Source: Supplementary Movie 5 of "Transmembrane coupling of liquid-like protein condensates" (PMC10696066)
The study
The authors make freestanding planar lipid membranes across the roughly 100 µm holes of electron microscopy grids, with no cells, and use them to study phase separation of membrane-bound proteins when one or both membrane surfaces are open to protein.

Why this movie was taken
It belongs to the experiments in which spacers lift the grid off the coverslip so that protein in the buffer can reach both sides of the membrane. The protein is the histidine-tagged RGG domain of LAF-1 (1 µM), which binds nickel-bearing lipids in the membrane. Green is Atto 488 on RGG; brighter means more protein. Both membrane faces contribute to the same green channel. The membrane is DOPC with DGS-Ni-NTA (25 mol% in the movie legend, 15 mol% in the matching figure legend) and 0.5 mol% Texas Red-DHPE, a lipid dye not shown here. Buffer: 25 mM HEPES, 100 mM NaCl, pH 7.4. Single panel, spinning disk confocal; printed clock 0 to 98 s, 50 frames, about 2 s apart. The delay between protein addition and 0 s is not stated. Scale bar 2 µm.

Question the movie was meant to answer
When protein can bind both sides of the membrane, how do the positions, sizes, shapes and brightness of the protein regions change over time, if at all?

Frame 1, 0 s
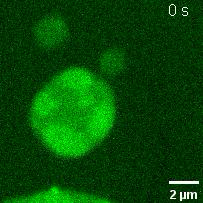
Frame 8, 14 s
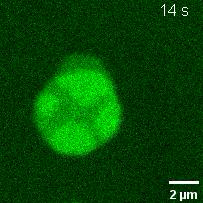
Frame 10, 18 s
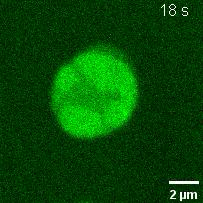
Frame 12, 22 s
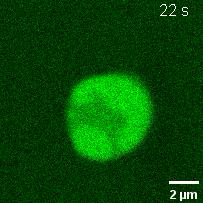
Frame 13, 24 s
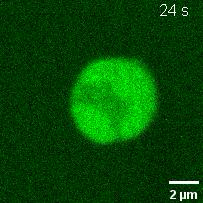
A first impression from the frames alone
Faint domains are taken up as added overlap, not as added outline, so dense layers on opposite faces appear to seek register across a plain DOPC bilayer. Seen: each faint domain touches the rim, becomes a fringe within about 2 s, and the fringe vanishes over a few seconds while the bright area grows. By the notes' measurements the three domains cover nearly 9 µm², yet the combined outline gains only 2-3 µm². Inference: the newcomers lie on the opposite face, fuse with the overlap layer there and are brought into register. Why it matters: the membrane is mainly one unsaturated lipid, with no obvious lipid-ordered phase to carry the signal across. Undulation suppression, leaflet packing or electrostatics would have to do it. Chance contact plus same-face fusion explains the merging, but not the loss of the exposed fringe.

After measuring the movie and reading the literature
Protein patches line up across a membrane
Three faint protein patches each slid under a larger patch, apparently on the opposite face of a membrane, adding far more brightness than size; this is the cross-membrane coupling that the source paper already reports with the same movie.

What cannot be tested comes first: one dye marks both faces, so which face each patch sits on is inferred, and nothing here varies tension, salt or lipid. The cause of any attraction is untested.

Protein condensed on both faces of a cell-free membrane. In 3 of 3 arrivals a faint patch met a large one and its exposed part shrank away. The patches brought about 8.3 µm², but the large outline grew by only 0.8-1.0 µm² each time, about a third. So most, not all, of the area was taken up as overlap. The fringe kept the faint patch's brightness while shrinking, over roughly 6 to 12 s. Movie 4 shows the same in its one event.

Opposite faces is the best reading. Brightness adds: the faint layer plus the large patch's plain layer equals the overlap within about 4%, in 2 of 2 large patches, although the two layers differ. In the one same-face contact measured (Movie 3) the outlines summed to 97.5% and bright area did not grow.

Attraction across the membrane is a weaker inference. Bright patches lying wholly inside the large one in frame 1 are unlikely by random placement (p 0.005-0.014), but patches that formed there would also give this, and Movie 3's first frame gives only p 0.10. Merging with patches already in register also helps to pull the newcomers in.

Measurements against: bright area grew 2.27 µm² when nothing arrived, as much as with the third arrival, so the bright-area budget is not clean. Total light rises more than arrivals explain, so protein was probably still binding. A third of the area does become outline. Small rim slivers persist in later frames, so I withdraw 'no fringe later'. A fixed dark band made the right side look paler; it is now corrected. 'Plain DOPC' also understates 15-25 mol% nickel lipid, which a referee thought could be a large share beneath the protein.

None of the main finding is new. Figure 3i is this movie, with the three patches labelled and the same argument from brightness without size. Figures 4-6 and Supplementary Figures 4 and 8 extend it to other proteins and oils, and the text leaves the mechanism open. Register of lipid domains in a free bilayer was known.

What is left is small: the two layers differ in brightness, about 0.63 and 0.72 to 1, where the paper draws about 0.5 each. Raw linear data would be needed to use this as a tag.

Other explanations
(a) Same-face fusion with thickening that hides area: 0.05. Against: 1 of 1 same-face contact conserves outline and adds no bright area; summed unequal levels would be a coincidence. For: a third of the area is kept as outline, and only one control event was measured.
(b) Opposite faces by chance, with merging and rounding of the under-layer pulling the patch in and no attraction across the membrane: 0.2. For: arrivals touch and merge with rim patches. Against: 4 of 4 main fringes vanish, and containment is unlikely by chance (p 0.005-0.014, with the caveat above). The paper says free passage was never seen.
(c) Shading, focus or threshold: 0.02 for the whole effect. The levels, per-event outline and fringe survive flat-fielding.
(d) Binding from solution causes bright growth: yes in part, +2.27 µm² with no arrival; it does not remove a fringe.

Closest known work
PMC10696066 (opened): the source paper; same movie, events and inference. Left as new: only the area budget and the unequal face levels.
PMC7115998 (opened, passages): freestanding bilayer with a different dye in each leaflet, lipid domains in register, line tension and undulations as drivers; differs in having ordered lipid domains and no protein layer.
PMC7198703 (opened, passages): review of registration by line tension, undulations and interdigitation, covering the mechanisms the first reader lists, for lipid domains.
PMC11140749 (abstract only): registration of lipid domains in droplet interface bilayers.

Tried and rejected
Pale right side in frames 36-39 as a shifted lower layer that recentres: dropped, a fixed shading dip lies there. Bright-area gain as a clean per-event budget: dropped, it drifts +2.27 µm² without arrivals. 'No fringe later': withdrawn. Outline gain as only rim brightening: not upheld, +0.8 to +1.0 µm² remains per arrival after flat-fielding, while the two no-arrival windows give -0.04 and -0.2. Movie 4 outline budget: not used, the patch is cropped.

